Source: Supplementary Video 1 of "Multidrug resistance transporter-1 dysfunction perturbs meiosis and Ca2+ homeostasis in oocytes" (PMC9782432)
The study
The authors compare oocytes from wild-type CF-1 mice and from mice carrying a loss-of-function mutation in Mdr1a, which encodes multidrug resistance transporter-1 (MDR-1), an ATP-dependent efflux pump. They ask whether MDR-1 matters for oocyte quality, including meiosis.

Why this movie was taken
It is live imaging of in vitro maturation. Oocytes were isolated from ovaries, stripped of surrounding cells, held in prophase arrest at the germinal vesicle (GV) stage with milrinone, then released into milrinone-free M2 medium at 37°C. The caption lists A as wild type and B as mutant; this file is labelled A only, so it appears to be the wild-type control. A single oocyte is shown in greyscale, apparently by transmitted light, with no fluorescent marker; the exact contrast method is not stated. Images were taken every 30 min with a 20× objective; the printed clock (hours:minutes) runs from 00:00 to 18:00. Time 0 is roughly 30 min after release. Scale bar 20 µm.

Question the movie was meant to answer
How does a wild-type oocyte change in appearance after release from arrest, when, and how does it divide, for comparison with mutant oocytes?

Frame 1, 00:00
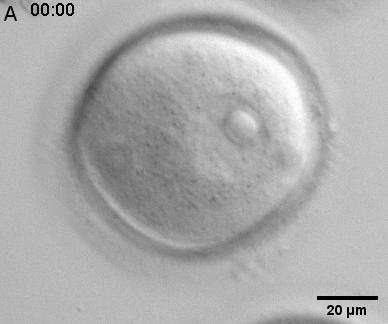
This is a fully grown mouse oocyte, about 70-75 µm across, inside its zona pellucida, the glycoprotein coat that appears as a rim around the cell. Its nucleus, the germinal vesicle (GV), holds chromosomes paused in prophase of meiosis I. In other work, high cAMP keeps PKA active, which holds CDK1-cyclin B in check. Milrinone maintains this state by blocking the phosphodiesterase PDE3A. Once it is washed out, cAMP falls, CDK1 activates and the nuclear envelope breaks down. A spindle then assembles, moves to the cortex through actin-based forces, and drives a very unequal division that yields a small polar body and a large egg, which arrests at metaphase II. The experiment asks whether losing the efflux pump MDR-1 disturbs this programme; this oocyte appears to be the wild-type reference.

About 30 min after release, the oocyte has not yet visibly resumed meiosis. A prominent round nucleolus, roughly 10 µm wide, remains, with a faint curved border beside it that is probably the nuclear envelope. The GV lies off-centre, nearer one side of the cortex. The cytoplasm is finely granular, and no polar body is visible. CDK1 may already be rising, but unlabelled imaging cannot show that.

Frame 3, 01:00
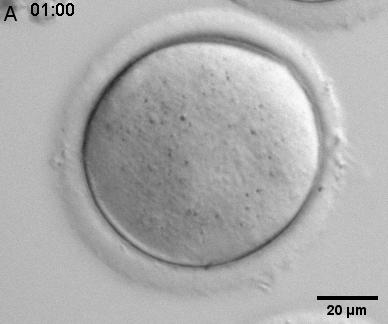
The oocyte has probably resumed meiosis by breaking down its germinal vesicle: the nucleolus and the faint border beside it are gone by 00:30, about an hour after release, and have not reappeared at 01:00. The focal plane also moved closer to the cell's equator, so a nucleus left out of focus remains possible; continued absence in later frames would strengthen the case for breakdown.

In other work, falling cAMP lets active CDK1-cyclin B phosphorylate lamins and nuclear pore proteins, dismantling the envelope while the nucleolus disperses. Nuclear contents then mix with the cytoplasm, and condensing chromosomes become accessible to microtubules. Here, finely granular cytoplasm now occupies the former nuclear site, but chromosomes and any early spindle are invisible without labels.

The oocyte remains one undivided cell with no polar body, as expected this early, since spindle assembly and migration normally take several more hours. Its rounder outline may simply reflect the focus change.

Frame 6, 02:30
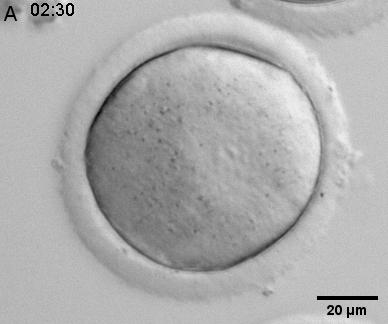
The oocyte's cortex is changing shape while the cell stays in meiosis I. One blunt corner is already present at 01:00 on an otherwise smooth outline, the outline is slightly uneven by 02:00, and by 02:30 it has several flattened facets joined by blunt corners. In other work on mouse oocytes, Arp2/3, acting downstream of the kinase Mos, progressively thickens cortical actin and drives myosin II off the cortex, lowering cortical tension and helping the spindle move outward (PMC4725770). The start of such softening could explain the facets, but slight volume loss or a focus shift could contribute.

No nucleolus or nuclear border has returned, which strengthens the case that the germinal vesicle broke down by 00:30. Near the cell's middle, a granule-poor patch with coarse, oval relief is clearer from 02:00. It may be where organelles are being excluded around condensed chromosomes and a forming spindle, though this is a guess without labels. No polar body or cleavage furrow is visible.

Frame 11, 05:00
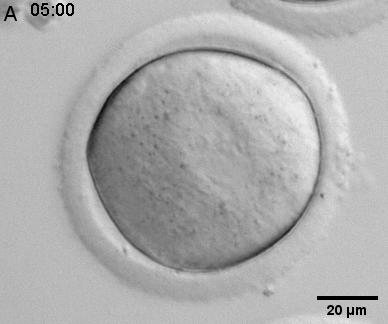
The oocyte is probably building its meiosis I spindle deep in the cytoplasm. The granule-poor patch persists near the cell's middle throughout and becomes better defined from about 04:00. By 05:00 it is an elongated clearing, roughly 25 µm long, with granular cytoplasm along its sides. In other work, microtubules nucleated from many acentriolar organizing centres sort into a bipolar spindle 3-4 hours after nuclear envelope breakdown (PMC6168559), excluding large organelles while mitochondria and ER gather around it. The clearing's size and timing fit this, although chromosomes and microtubules remain unresolved and a focus shift could sharpen its edges. It shows no clear move to the cortex, so migration has probably not progressed far.

The blunt corners have partly rounded out since 03:30, though the sharpest corner and one flattened flank beside it persist. The cell's mean diameter falls from about 74.5 to 73 µm inside an unmoving zona, so a small volume loss may add to the facets. Both points weaken the earlier reading of the facets as the start of steady cortical softening. The cell has no furrow or polar body yet.

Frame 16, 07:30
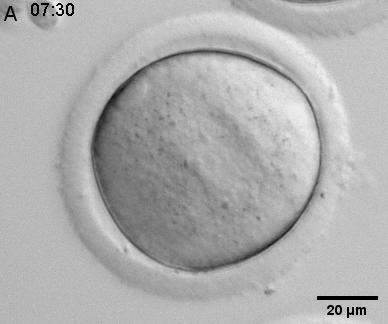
The oocyte is most likely in prometaphase to metaphase I, with a maturing bipolar spindle still inside the cytoplasm. The central clearing keeps its position but changes from an oval with vague borders into a straighter, more parallel-sided band, with its edges sharpest from about 06:30. This fits microtubules bundling along one axis and pushing granules aside, and strengthens the spindle reading, though chromosomes and poles remain unresolved. The band's ends show no clear advance toward the cortex. In other work, spindles usually reach the cortex 4-7 hours after nuclear breakdown (PMC6168559), so this one is late, or its movement is masked by the single focal plane.

In other work, kinetochore attachments stabilise slowly over these hours, while the spindle checkpoint restrains APC/C and so preserves securin and cyclin B. An actin network carries the spindle outward along its long axis. The checkpoint's hold would explain why this oocyte has no furrow or polar body yet.

The sharpest corner has rounded further, while the flattened flank beside it persists, so the cortex shows no sign of dividing.

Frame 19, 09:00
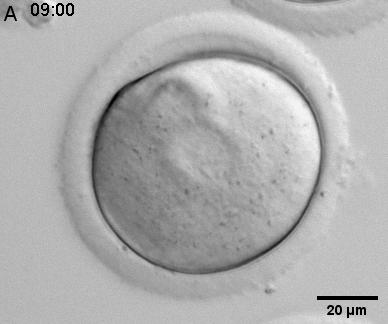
The oocyte has probably entered anaphase I and begun forming its first polar body. It changes little through 08:30, then reorganises by 09:00. The cortex in line with one end of the spindle-like clearing flattens and dips slightly, a blunt corner forms beside it, and an arched fold about 15 µm across appears just inside. The clearing becomes a broader oval, shifted a few micrometres toward this site, and one of its borders runs up to the fold. Granules throughout the egg lose the pattern they had kept for hours, so the whole cytoplasm is rearranged, though a focus change may add to this.

In other work, once the spindle checkpoint is satisfied, APC/C triggers loss of securin and cyclin B, and separase releases the homologous chromosomes. The fall in CDK1 activity also sets off actin polymerisation that propels the spindle into the cortex, so the membrane protrudes around its leading half within about 25 min (PMC6168559). The fold could therefore be the budding polar body seen partly face-on, holding one half of the spindle, with the oval as the half left in the egg. Together they span roughly 35 µm, close to the 37 µm reported for such spindles at the end of anaphase (PMC6168559). Cell rotation or refocusing could contribute.

The long-flattened flank, about a quarter-turn round the cell from the fold, bulges out and rounds, suggesting cell-wide mechanical change or a shift within the zona. No separate polar body is visible yet.

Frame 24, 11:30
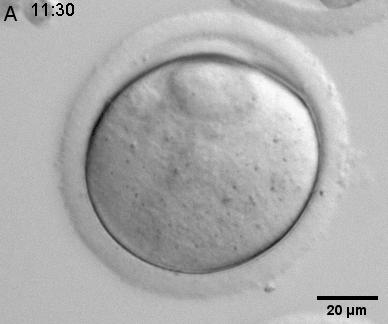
The oocyte has very probably completed its first meiotic division and extruded its first polar body, which lies partly over the egg rather than at its edge. This supports reading the 09:00 fold as the start of division. By 09:30 the central clearing has gone and the fold has become a lobed outline beneath the same cortex, already about 25 µm across. It smooths by 10:00 and is a rounded body of much the same size by 10:30. Most of its growth therefore falls within the hour from 08:30 to 09:30, and the egg's granules hold a steady pattern again from about 10:00.

In other work, an actomyosin ring closes around the spindle's midzone, placing one set of homologous chromosomes in the polar body while the egg keeps most of the cytoplasm. Full separation is hard to confirm in this view.

By 11:30 the body has shifted along the cortex, is foreshortened, and has widened to nearly 30 µm. Turning of the egg within the zona could foreshorten it, while the widening suggests that it also flattens against the egg. A paler patch beside it from 11:00 could be where the metaphase II spindle is forming, but this is a guess. No nucleus has re-formed, as expected, since CDK1 activity rises again without an interphase.

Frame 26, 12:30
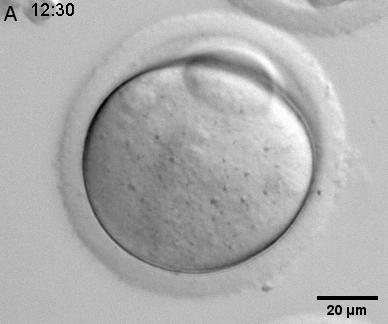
The egg has finished its first division, and the first polar body now looks like a distinct small cell pressed against it. By 12:00 the polar body's outer edge starts to rise beyond the egg's outline, and by 12:30 it forms a low cap about 30 µm wide in the perivitelline space, with the egg's cortex flattened beneath it. This strengthens the case for extrusion, although the closure of the last cytoplasmic bridge cannot be seen.

The change probably owes more to a shift of the polar body into profile than to further growth. The polar body slides by roughly 10-15° along the cortex. Many granules move 2-4 µm in the same rotational sense, but others do not follow, and their average turn is only about 2°. Turning of the whole egg therefore explains only part of the shift; the polar body may also slide over the egg, and internal flow may add to the granule motion.

In other work, eggs at this stage assemble a metaphase II spindle near the polar body, and Emi2 restrains APC/C to hold arrest. No such spindle is resolved here. The paler patch I suggested might mark it now merges with bright shading along the cortex, more like an optical effect, so that guess is weaker.

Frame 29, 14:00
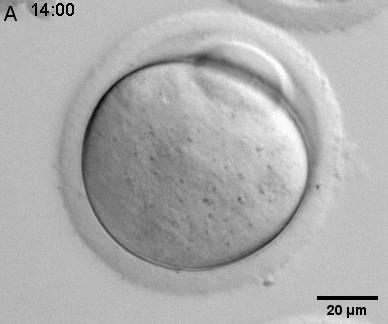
The egg appears to be in a stable post-division state, and its first polar body is coming further into profile. From 12:30 to 14:00 the polar body's cap rises steadily from about 5.5 to 8 µm above its contact with the egg, while the part lying over the egg narrows and fades. This reciprocal change favours a shift of the polar body toward the egg's edge over new outgrowth. Tilting of the whole egg is at most part of it: deep granules stay recognisable in focus and turn only about 1°, while the polar body moves about 7° along the cortex. Sliding or rounding of the polar body probably contributes. A shaded boundary now runs the length of the contact, with the egg's cortex flattened against it, as expected for two cells pressed together, though a remaining cytoplasmic bridge cannot be excluded.

The egg shows no nucleus, new furrow or second polar body. That fits metaphase II arrest, which in other work is held by Emi2 and Mos-MAPK signalling until sperm-triggered calcium rises release it, but the spindle and chromosomes remain unseen here.

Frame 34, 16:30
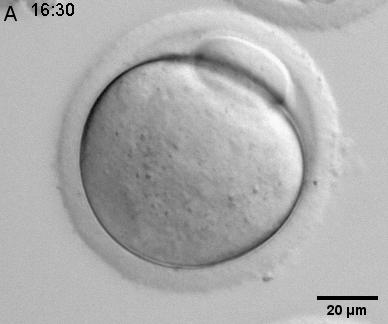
The egg is holding a stable post-division state, as expected for metaphase II arrest. Over these two and a half hours it keeps its diameter to within about 1 µm and its cortex stays smooth, with no nucleus, new furrow or second polar body. In unfertilised mouse eggs, this hold keeps CDK1 active and sister chromatids joined until sperm-triggered calcium release.

The first polar body stays intact, without the shrinkage or fragmentation seen in some polar bodies. Its cap rises from about 8 to 9.5 µm, at less than half the earlier pace, and levels off by about 16:00, while its free margin meets the egg at a sharper notch from about 15:00. Slight rounding or residual tilting could explain this.

The egg's granules gradually redistribute while the contact site barely moves. Slow internal flow may contribute; in other work, Arp2/3-dependent streaming helps keep the metaphase II spindle near the cortex. A smooth, lens-shaped patch beneath the polar body is most likely the part of the polar body that still overlaps the egg, because it is what remains of the overlap as that narrows. It gives no evidence for where the metaphase II spindle lies.

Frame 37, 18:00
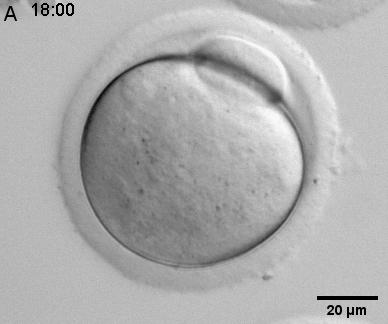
The egg ends the movie apparently held at metaphase II: it stays slightly oval, about 68 by 73 µm, with a smooth cortex, no nucleus, new furrow or second polar body. The first polar body remains intact, and its cap keeps its height of about 9.5 µm. Its free margin draws in by only about 1 µm, probably through slight rounding or tilting. The lens-shaped patch beneath it keeps a curved edge that joins the polar body's outline near the notch, as expected for an overlapping polar body.

Some deep granules drift about 5 µm, broadly away from the polar body, while others near the cortex barely move. This unequal motion favours slow internal flow over whole-egg rotation, but does not show the central return flow toward the spindle described in other work.

This apparent wild-type reference thus loses its germinal vesicle by 00:30 and divides once, unequally, with the change of shape starting between 08:30 and 09:00 and a rounded polar body by 10:30; chromosome segregation remains untested.

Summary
A fully grown mouse oocyte waits in prophase I because cAMP, preserved here by milrinone, keeps CDK1 inactive. In other work, release activates CDK1, dismantles the nucleus and allows spindle assembly; APC/C then triggers anaphase and a very unequal division. This oocyte still has a nucleolus at 00:00 but none from 00:30, so its germinal vesicle probably broke down about an hour after release. An elongated, granule-poor clearing becomes defined by 05:00 and straightens by 07:30, probably marking the meiosis I spindle. At 09:00 the cortex flattens in line with the clearing, an arched fold appears and the egg's granules are rearranged. By 09:30 the clearing is gone and the fold is about 25 µm across; a rounded first polar body is present by 10:30. From 12:00 to 14:00 the polar body comes into profile, probably by sliding or rounding on the egg as well as by tilting. Through 18:00 the egg forms no nucleus, furrow or second polar body, consistent with metaphase II arrest.

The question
The apparent wild-type oocyte loses its nucleolus and probable nuclear border between 00:00 and 00:30. It begins an unequal division between 08:30 and 09:00, about 8-9 hours after nuclear breakdown, within or near the 7-9 hours reported for mouse oocytes (PMC6168559), and has a rounded polar body by 10:30. The 14:00 and 18:00 frames show that body as a distinct small cell against a large, undivided egg. In the companion panel B, apparently the mutant, the nucleolus is also gone by 00:30, but the clearing stays central and the cell cleaves into two nearly equal halves from about 07:00. The movie answers when and how this oocyte changes shape fairly clearly, to within the 30-minute sampling. Overall the answer is partial: the focus change weakens the breakdown time, final abscission is unresolved, and spindle and chromosomes are unlabelled. One oocyte per genotype cannot show what losing MDR-1 does; that needs many cells.

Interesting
The probable spindle clearing is still near the cell's middle at 08:30, half an hour before the fold appears. In other work, spindles reach the cortex hours before anaphase, but a second, CDK1-inactivation-driven migration after anaphase onset can make up for a failed first one (PMC6168559). This oocyte may lean on that late step, or the clearing may be an organelle-free zone that lags behind the spindle. Confidence is low to moderate; label tubulin and DNA and take z-stacks every few minutes.

The polar body's contact with the egg is about 30 µm wide, but its cap is only about 9.5 µm high. If it is round in plan, the cap holds roughly 2% of the egg's volume, so it looks wide because it is flattened, perhaps against the zona, rather than because it is large. The widths are fairly certain, the volume is not; measure it with a membrane dye, with and without the zona.

The cortex becomes faceted by 02:30 and stays partly flattened until division, while the cell's mean diameter falls from about 74.5 to 72 µm. Slow volume loss may therefore shape the outline as well as uneven cortical tension, though focus could contribute. The panel B oocyte is dented even more strongly, so faceting is not special to this cell. Confidence is low; combine micropipette aspiration with actin and myosin II imaging while controlling osmolarity.

